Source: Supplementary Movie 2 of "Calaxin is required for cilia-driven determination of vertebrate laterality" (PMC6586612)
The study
Calaxin, encoded by Efcab1, is a calcium-binding protein associated with outer arm dynein, the motor that drives the beating of cilia and flagella. The authors made Efcab1 knockout mice and zebrafish and examined sperm flagella and several kinds of motile cilia.

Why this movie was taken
It belongs to the analysis of sperm flagellar motility and is one of a pair (Movies 1 and 2) comparing genotypes. By the order of the pair this one is most likely Efcab1−/− sperm, with Efcab1+/− or wild type in Movie 1, but the caption does not state the genotype. Sperm from the cauda epididymis were suspended in TYH culture medium and filmed in a warm chamber 20 µm deep. Single panel, phase contrast, 10× objective, no fluorescent marker; the sperm appear bright on grey. According to the methods, recording was at 500 frames per second; the playback rate and any frame skipping are not stated. A white scale bar is at lower right; its length is not given in the available text. No clock is printed.

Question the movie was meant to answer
How do the sperm swim, and how do bends form and travel along their flagella?

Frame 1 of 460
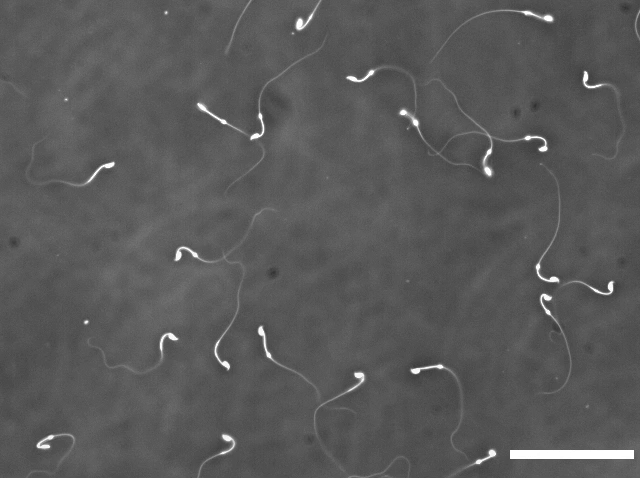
These are mouse sperm, each with a hooked head, a thick mitochondria-wrapped midpiece and a long principal piece tapering to the tip. Many carry a bright bead where the midpiece meets the principal piece, most likely a cytoplasmic droplet left over from sperm formation, which cauda sperm often still retain. Inside the tail runs the axoneme, nine microtubule doublets around a central pair. From other work, dynein arms burn ATP to slide neighbouring doublets, and structural constraints turn that sliding into bends; alternating which doublets slide produces bends of opposite sign that start near the head and travel tipward, pushing the cell forward. Outer arm dyneins supply much of the power and speed, and calaxin associates with them as a calcium sensor. The movie asks whether bends still form and travel normally, probably without calaxin, although the genotype is not stated.

Here the flagella are full length, and bends are present. Several midpieces are tightly curved while others are nearly straight, and many tails carry an opposite bend farther along. This variety fits cells caught at different beat phases, but stiff, immotile tails can also be curved, so one frame cannot establish beating, propagation or progress.

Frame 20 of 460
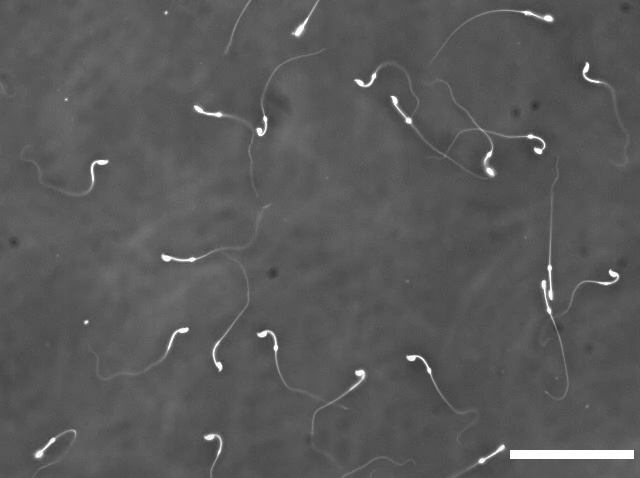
Most of these flagella are actively beating, which settles the doubt left by the first frame: axonemal sliding still produces bends, and some bends clearly travel. The sperm whose head almost touches a neighbour's shows this best. Its curved midpiece unbends within about ten frames, the proximal principal piece then straightens, and the remaining curvature moves tipward until only the tip is bent. A wave of doublet sliding and release passing down the axoneme would explain this. Other sperm are at different phases: one midpiece uncurls its hook while another, nearly straight before, curls into one.

Several axonemes run a second, faster rhythm. In the left-most sperm the midpiece stays hooked while short bends arise partway down the principal piece and run to the tip every 7–11 frames (14–22 ms if none were skipped). Distal dyneins can therefore cycle several times during one midpiece bend, so a fixed midpiece does not mean an idle or stuck flagellum.

The swinging midpieces carry their heads sideways, but few cells gain obvious ground in this short interval. One long, arced sperm is essentially motionless.

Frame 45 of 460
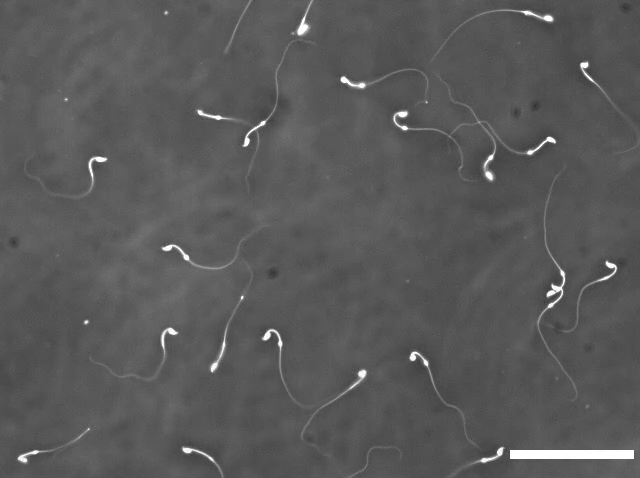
Several flagella now reverse their midpiece bend while the old bend passes into the principal piece, so sliding evidently switches from one set of doublets to the opposing set. The sperm with the tightest midpiece hook in the crossed-tail group opens it, is almost straight by frame 33, then curves the other way. Meanwhile the original curvature becomes an arch in the proximal principal piece and moves tipward. Its neighbour does the complementary half: its midpiece hooks by about frame 33 and stays hooked while a second, opposite bend moves down its tail. Fast bend formation followed by a hold suggests that switching, rather than bend growth, paces this part of the beat.

The reversal itself takes only about 12–15 frames, from release at about frame 27 to the opposite curve at about 40, or 25–30 ms if none were skipped. That is less than a full cycle, so beat frequency remains uncertain.

A third sperm in the group keeps its midpiece curved while its distal tail undulates, so distal bending can continue without visible midpiece reversal. The long arced cell remains still.

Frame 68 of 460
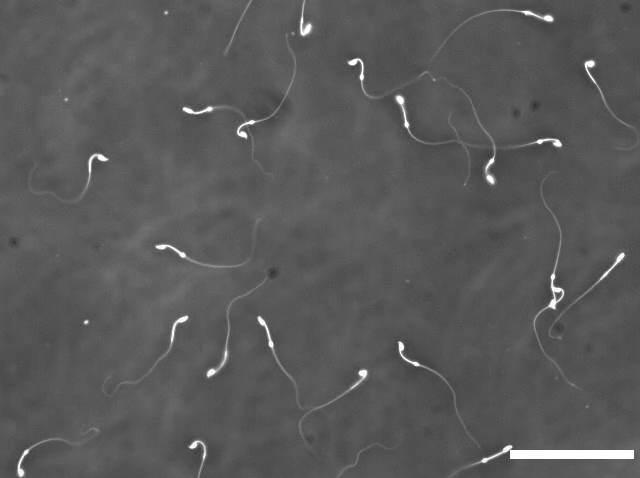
These flagella keep alternating between held bends and fast release, which supports switching as the step that paces the beat. In the crossed-tail group, the sperm whose midpiece hooked at about frame 33 holds that hook until about frame 60, then opens it within roughly eight frames. Opposing sliding probably takes over once a mechanical or regulatory threshold is crossed. Three other sperm also open deep midpiece bends quickly, but at different times, so each axoneme sets its own phase.

The sperm that reversed earlier is already back on its original side by about frame 52, more shallowly, while its reverse bend passes into the proximal principal piece. That excursion lasted about 25 frames, but it followed a hook held from at least frame 1, so hold plus switching needs 50 frames or more, roughly 10 Hz or slower if none were skipped. Short bends keep running down the left-most sperm's distal tail while its midpiece stays hooked, so the hold is local to the midpiece. Missing calaxin could slow switching, but so could cell condition; the paired movie is needed.

Heads mainly swing sideways, and the long arced sperm remains still.

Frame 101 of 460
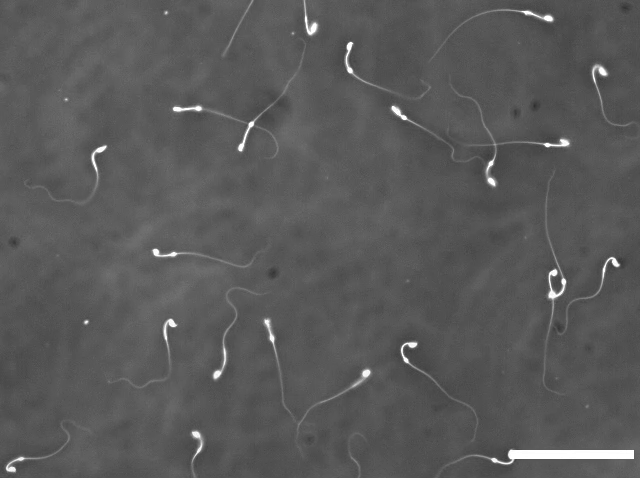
These axonemes separate two steps that earlier notes treated as one: letting go of a bend and building the opposite one. In the crossed-tail group, the upper sperm holds its midpiece hook until about frame 85, opens it within some five frames, then curves the other way by frame 101, a quick handover. The sperm pointing the opposite way from its neighbours straightens by frame 79 but stays almost straight for about 15 frames before a reverse hook appears. Sliding probably stops or balances there before the opposing doublets win, so the beat can pause at either stage.

Another sperm in this group hooks by about frame 79 and holds while its principal-piece bend travels tipward, tightening distally, so propagation continues during the hold. Its midpiece looks foreshortened by frame 101, suggesting out-of-plane tilt or roll; some "straight" phases could be bends seen edge-on.

Most cells gain little ground. Whether these pauses reflect missing calaxin still needs the paired movie.

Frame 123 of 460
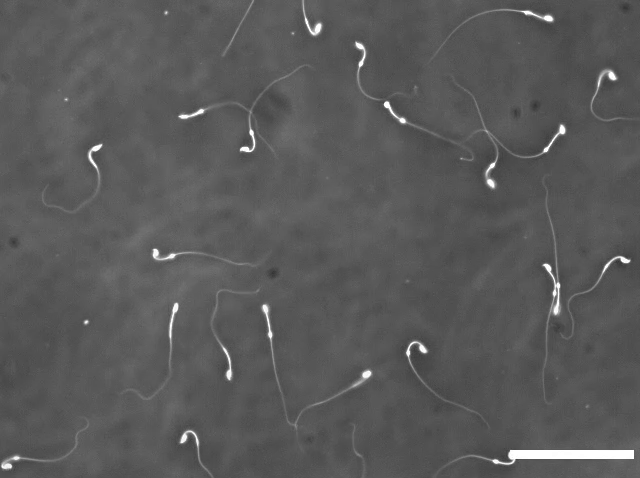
These axonemes now show release and propagation as one continuous event. In the crossed-tail group, the sperm facing away from its neighbours keeps its reverse hook until about frame 112, then opens it and is nearly straight by frame 119. As the hook opens, an arch of the same sign grows in the proximal principal piece and is deep by frame 123. Active sliding has probably moved tipward rather than simply shut off. This hook is held for a shorter time than the earlier one in its neighbour, so hold time varies.

The foreshortened midpiece regains its length by about frame 112–116 and is curved by frame 123, which supports a temporary tilt or roll out of plane.

Two side-by-side sperm facing opposite ways open their hooks several frames apart, one by about frame 112 and the other by frame 119, so even near-contact does not synchronise them here. The long arced sperm stays still. Several midpieces hold their curvature while trains of short bends run down the distal tail every 7–10 frames, again placing the hold in the midpiece and not in the whole axoneme.

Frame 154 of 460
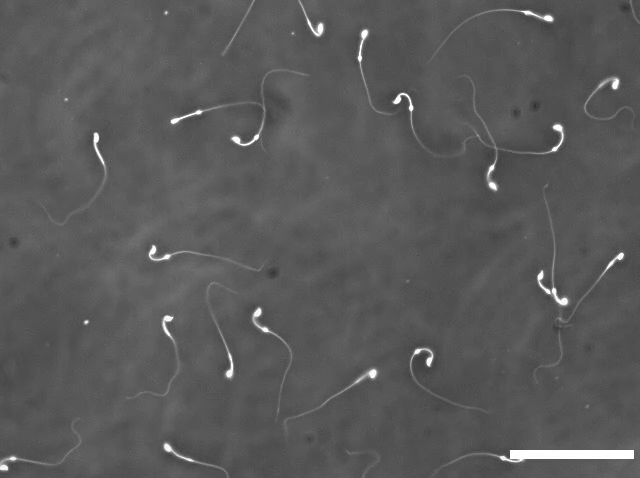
These axonemes do not always alternate midpiece bends evenly. In the crossed-tail group, the sperm facing away from its neighbours has a nearly straight midpiece at frame 128, then hooks by frame 139 toward the same side as the arch still travelling down its principal piece. No deep opposite midpiece hook comes between. Straightening therefore need not lead to a full reversal: the original doublets probably re-engage after only weak opposing sliding, although out-of-plane bending could hide some of it. The hook forms within about ten frames, holds, and begins to widen by frame 154.

The neighbour on its left bends more evenly. As its midpiece hooks, the proximal principal piece deepens into an opposite arch, giving an S-shape that fits opposing sliding in successive segments.

Elsewhere, two long-held hooks open quickly between frames 144 and 154, again a long hold followed by a fast release. The long arced sperm remains still. Uneven bending alone does not establish a calaxin effect.

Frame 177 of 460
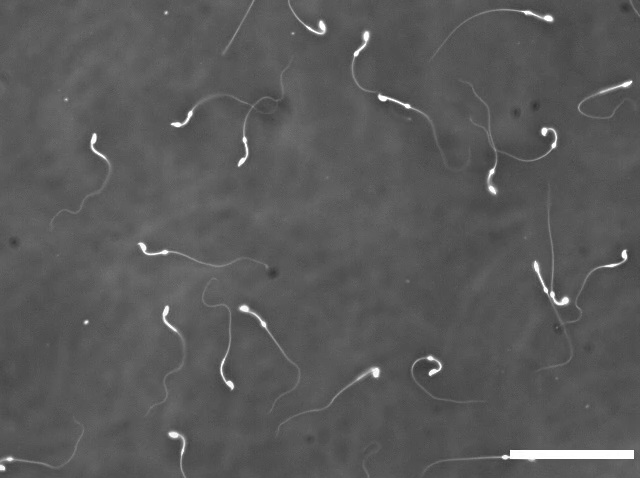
These axonemes are strongly biased toward one bend direction, and several cells now show it. The sperm whose tail tip stays beside the dark spot opens its midpiece hook by frame 162, bends only weakly the other way around frame 165, then re-hooks toward the original side by frame 177. Meanwhile a bend of the original sign appears in its principal piece, so the old bend probably travels on while the midpiece starts over. One of the two sperm with crossed tails above it also opens, reverses weakly and returns. The curled sperm right of centre only partly uncurls before hooking again. One doublet set probably dominates sliding; tilt could hide some of the reverse bend. In other work calcium alters flagellar asymmetry, but this movie alone cannot implicate calaxin.

Three other sperm release long-held hooks within about four to eight frames, at different times. The first cell's tip may be tethered, which would prevent progress. The long arced sperm remains still.

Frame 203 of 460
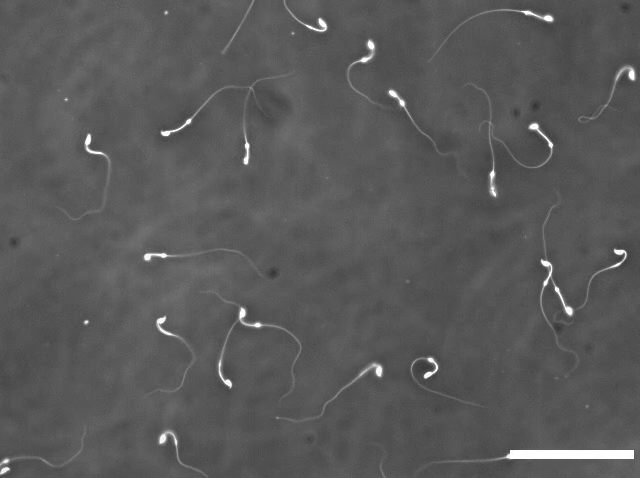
These axonemes start a new midpiece bend before the previous wave has left the tail. The sperm at the right margin is nearly straight in the midpiece at frame 177 and hooks by about frame 194, while its older bend tightens into a loop closer to the tip. The sperm below the long arced cell shows the handoff clearly: its midpiece hook holds to about frame 186 and opens by frame 199 as a deep arch forms in the proximal principal piece, so active sliding has probably moved distally. In the side-by-side pair facing opposite ways, one midpiece hooks by frame 190, while the other holds its hook until frame 194 and releases within about five frames.

Three midpieces look shortened as well as straight by frame 203: one with the crossed tails at left, the one beside the dark spot, and one that hooked only briefly around frame 186. They probably tilted or rolled out of plane, so some apparent unbending may be three-dimensional motion rather than loss of sliding. The long arced sperm remains still.

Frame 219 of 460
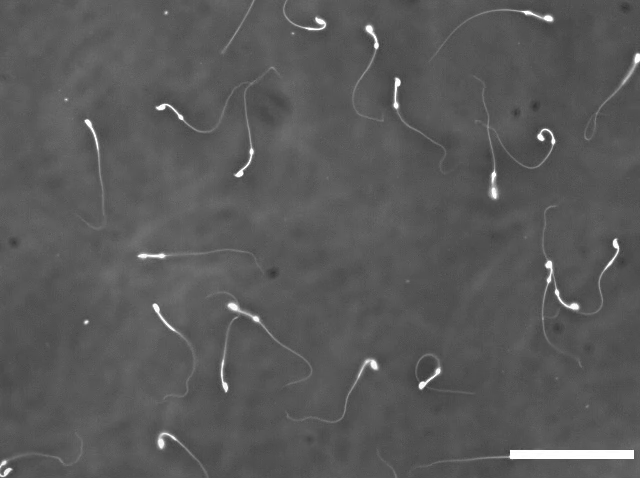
Several axonemes pass a bend on and build its opposite in one quick handover, so alternation works well when switching succeeds. In the left crossed-tail pair, one sperm's midpiece bend becomes an arch in the proximal principal piece by frame 211, and by frame 219 its midpiece is hooked the other way. Opposing doublets probably take over near the head as the earlier sliding zone moves tipward.

The left-most sperm shows an incomplete version. Its hook opens by frame 211 and the older bend runs almost to the tip, but only a shallow reverse curve follows, leaving most of the tail nearly straight. Propagation can therefore finish before a strong new bend is ready.

The three midpieces that looked shortened at frame 203 regain length, supporting temporary tilt; the partner in that crossed pair lengthens by frame 211, then hooks. At the right margin, a hook held since about frame 194 releases between frames 211 and 216. The long arced sperm remains still.

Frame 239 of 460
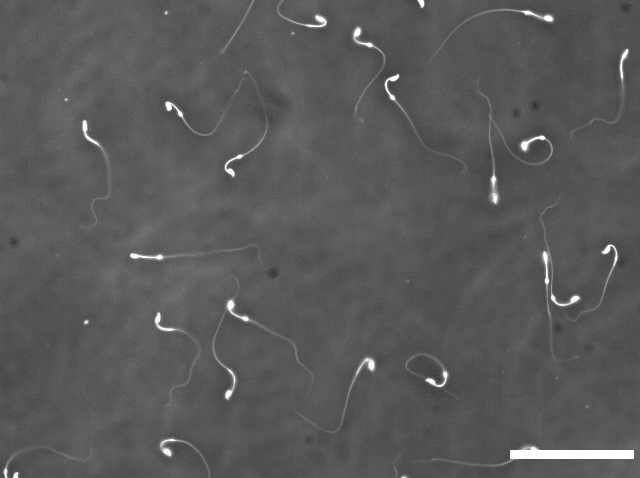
These axonemes are mostly building new bends, and a pause seen earlier turns out to be a delay. The left-most sperm, almost straight at frame 219, turns its shallow curve into a deep arch in the principal piece while its midpiece bends the opposite way by frames 232–239. I called that curve incomplete, but it grew as it travelled, probably because doublet sliding kept building along the tail.

The lower sperm in the left crossed-tail pair swaps midpiece bends by about frame 229, with the old curvature deepening farther along. At the right margin, the distal loop opens by about frame 232 as a new bend forms proximally, so the old wave finishes at the tip.

Not every switch is completed. In the right crossed pair, one midpiece hook opens only partway from frames 226 to 239, to about half its earlier angle, while its principal piece stays arched the same way; its head blurs, so some of this may be tilt. The curled sperm re-hooks in the same direction as its loop, supporting biased sliding. The long arced sperm remains still.

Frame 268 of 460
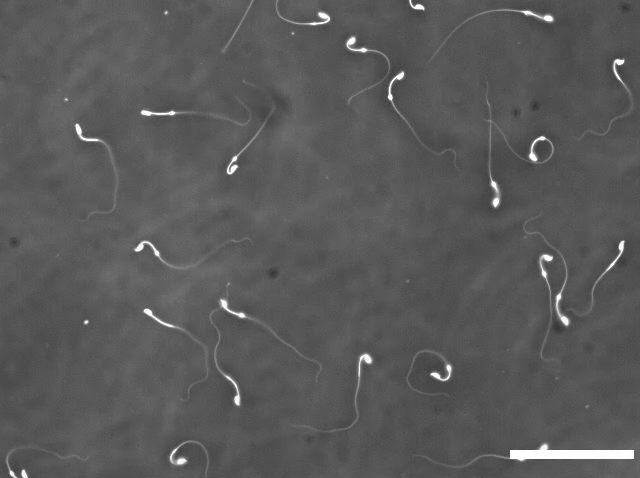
These axonemes bend the midpiece and proximal principal piece in opposite directions almost together, which suggests that opposing doublet sliding in neighbouring segments builds one S-shaped wave. The sperm beside the dark spot, nearly straight at frame 239, shows this best: a midpiece curve and a shallow opposite bend appear by frames 249–256, then both deepen. The right-margin sperm forms a similar S from a nearly straight midpiece.

In the lower-right trio, one hook opens by frame 249 and its curvature becomes a proximal principal-piece arch by frame 263. The adjacent midpiece hooks meanwhile, and the third holds its hook until about frame 258 before opening quickly, so close neighbours still switch independently.

In the right crossed pair, the curled sperm's half-opened hook tightens again by about frame 244, and its same-sign curvature then closes the tail into a loop, so sliding is strongly biased and its partial opening was no handover. Its partner's midpiece stays nearly straight and short, probably tilted out of plane. The long arced sperm remains still.

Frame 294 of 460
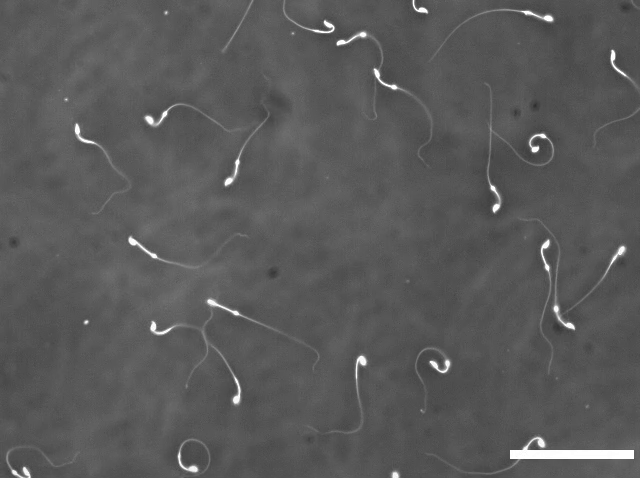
These axonemes can switch quickly between long holds. The lower of the two sperm that overlap near the top opens its midpiece bend by frame 272, reverses by 277 and has returned to the original sign by 294, as the reverse bend becomes a deep proximal principal-piece arch. This out-and-back switch takes about 26 frames, much like the 25-frame excursion seen around frames 27–52, so long holds do much of the slowing of the beat.

A hooked sperm in the lower-right trio also releases, reverses weakly and returns, probably because one doublet set dominates sliding. By contrast, the lower sperm of the left crossed-tail pair, whose tail reaches the large dark smudge, releases by frame 277 but stays nearly straight until about 290, when a shallow opposite bend starts. Release therefore does not set when the next bend begins.

The curled sperm only partly uncurls before coiling tighter the same way, again showing bias. One left-side hook holds until about frame 288, then straightens by 294. The long arced sperm remains still.

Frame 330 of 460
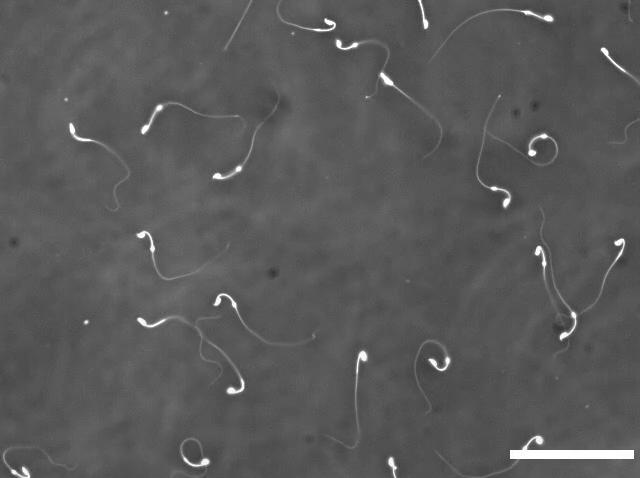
These axonemes show that waiting and bend growth both lengthen the beat. In the lower sperm of the left crossed-tail pair, the shallow midpiece curve seen at frame 294 deepens for about 30 frames and then begins to open at about 328–330, so growth can be slow. The two nearly straight midpieces at centre left instead wait until about frames 303–307 and then hook within roughly 10–18 frames, each as an opposite arch deepens in the proximal principal piece. Net dynein sliding may build against elastic and viscous resistance, but a delayed start accounts for much of these two slow half-beats.

The left-most sperm opens by about frame 304 and re-hooks to the same side by about 324 with little reversal. Its earlier openings came near frames 80, 160 and 220, so it repeats every 60–85 frames, roughly 6–8 Hz if none were skipped. A hooked neighbour in the left crossed-tail pair opens by about 320 and bends weakly the other way. In the lower-right trio, another midpiece stays straight until about 312 before reversing. Heads mostly swing sideways, and the long arced sperm remains still.

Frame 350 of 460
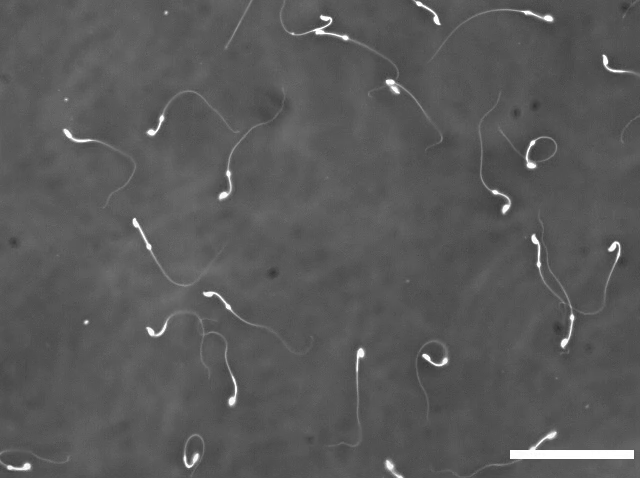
A single axoneme can change pace from one half-beat to the next, so slow bend growth is not a fixed property of the cell. The lower sperm of the left crossed-tail pair built its last midpiece bend over about 30 frames. It now straightens by frame 333, reverses weakly by about 337 and curves back toward the original side by 350, while the reverse bend becomes a proximal principal-piece arch. Its dyneins can therefore slide and switch quickly; load or regulation probably varies between beats.

Other cells again release held hooks within about four to eight frames. In the lower-left crossed group, the upper sperm opens by 337, bends weakly the other way, then starts re-hooking, consistent with biased sliding. Its lower neighbour opens from about 340 as same-sign curvature moves into its principal piece.

In the lower-right trio, one midpiece opens by 337 and reverses, another releases only at about 350, and the third stays hooked. The long arced sperm remains still.

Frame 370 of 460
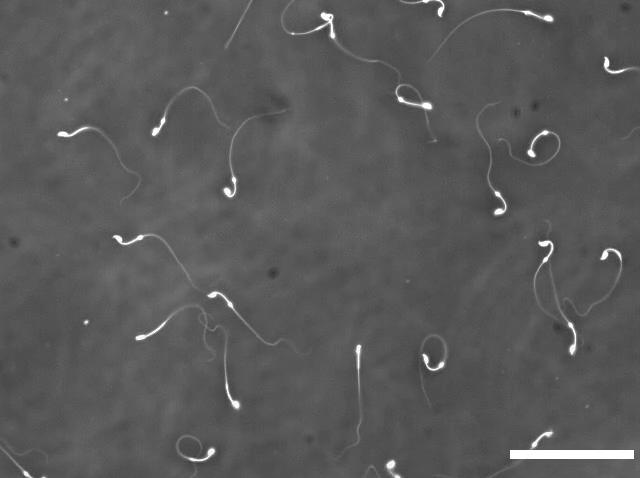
These axonemes launch a new S-shaped wave while the old one runs out, and the midpiece bend need not be held for long. The sperm whose tail reaches toward the lower-left crossed pair starts with a straight midpiece and a deep arch far along its tail. By frame 360 an opposite arch rises in its proximal principal piece, and by 370 its midpiece is bent the other way and the old arch has gone tipward.

The looped sperm above the lower-right trio tightens its midpiece by frames 357–360, then reopens steadily by 370 without reversing, so sliding probably weakens before the opposing doublets win. The curled sperm right of centre likewise partly uncurls and re-hooks the same way, again suggesting bias. By contrast, one lower-left midpiece holds its hook to about frame 363 and is nearly straight by 370.

In the trio, one midpiece hooks gradually, another reverses, and the third only begins to widen. A foreshortened midpiece near the top regains length, supporting tilt. The long arced sperm remains still.

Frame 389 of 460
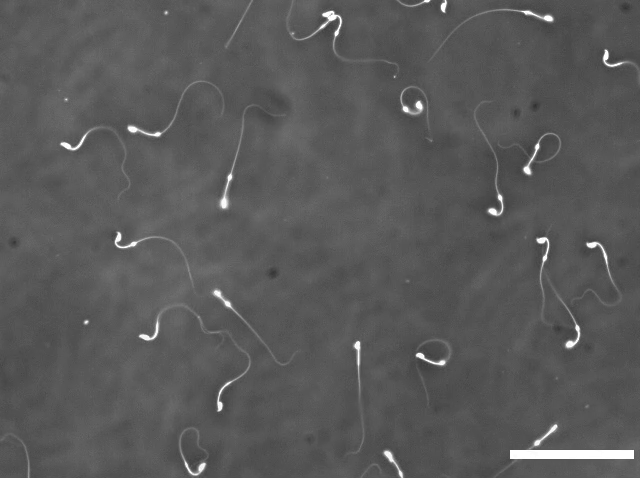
Several axonemes are building S-shaped waves slowly while others release bends quickly, again separating the pace of these two steps. In the lower-left crossed pair, two nearly straight midpieces take most of these 19 frames to curve as opposite arches deepen in their proximal principal pieces, probably because opposing doublet sets drive neighbouring segments. The lower sperm of the left crossed-tail pair instead holds its hook until about frame 380, then is nearly straight by 386, leaving its curvature far along the tail.

Its upper partner straightens its midpiece at about frame 379–382, then curves again toward the same side by 386 without a clear reversal. Its head blurs around 379, so some tilt accompanies the change. Another midpiece at centre left ends both straight and shortened, so its unbending may be partly out of plane.

In the trio, the right-hand midpiece opens by frame 383, then bends again to the same side by 389, supporting biased sliding. A straight cell at lower centre completes its tip bend without starting a clear new one, so propagation can finish before the next bend begins. The long arced sperm remains still.

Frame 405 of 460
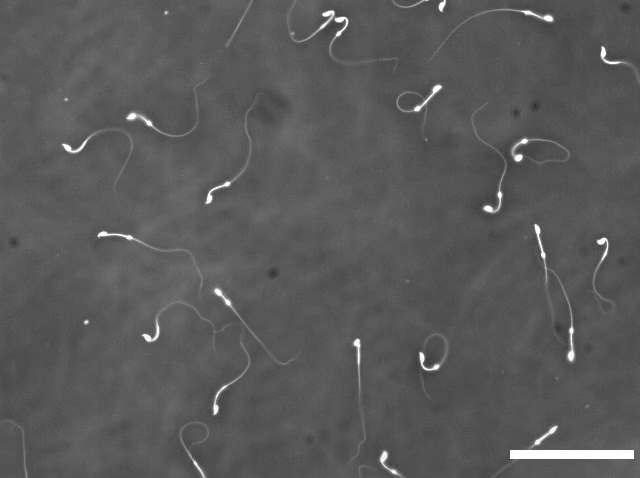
These axonemes can release a bend quickly or gradually, even in cells that lie almost together. In the lower-right trio, the upper midpiece opens by about frame 394 and then stays nearly straight, whereas the lower one takes until about 402. The third tightens its hook as an opposite arch grows in its principal piece. Opposing sliding or viscous load probably differs between these cells.

The lower sperm of the left crossed-tail pair builds a clear S within about ten frames, by frame 405, far faster than its 30-frame bend noted earlier. Its upper partner reverses both midpiece and principal-piece curvature by about 400, a full handover.

Two looped sperm, one above the trio and one right of the lower-centre straight cell, bend their midpieces again in the same sense as their loops, supporting biased sliding. The coiled sperm near the arced cell's tail straightens its midpiece while its principal piece stays looped, so its curvature has shifted distally. Two straight midpieces still launch no new bend, and the long arced sperm remains still.

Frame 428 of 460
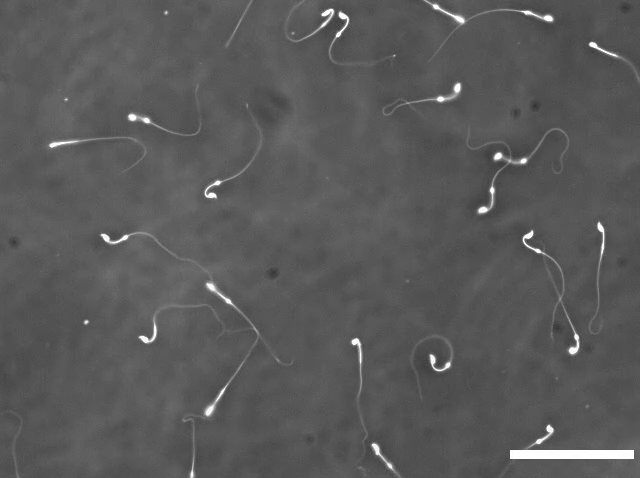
These axonemes can fully reverse even in a cell that looked locked to one bend direction. The looped sperm above the lower-right trio opens its midpiece from about frame 413, is nearly straight by 420 and bends the opposite way by 428, while its old curvature deepens in the proximal principal piece. Its earlier same-sign bending was therefore a bias, not an inability to reverse; opposing doublets can win. Its neighbour below opens by frame 413 but re-hooks toward the original side by 428, and the coiled sperm near the arced cell's tail sends its loop tipward as its midpiece bends again in that loop's direction.

The lower-centre straight cell finally starts a shallow bend near its head, so its long straight phase was partly a delayed start. In the trio, two straight midpieces hook while the third gradually opens; the left-most and right-margin hooks release. The long arced sperm remains still even as another sperm's head swings against its tail.

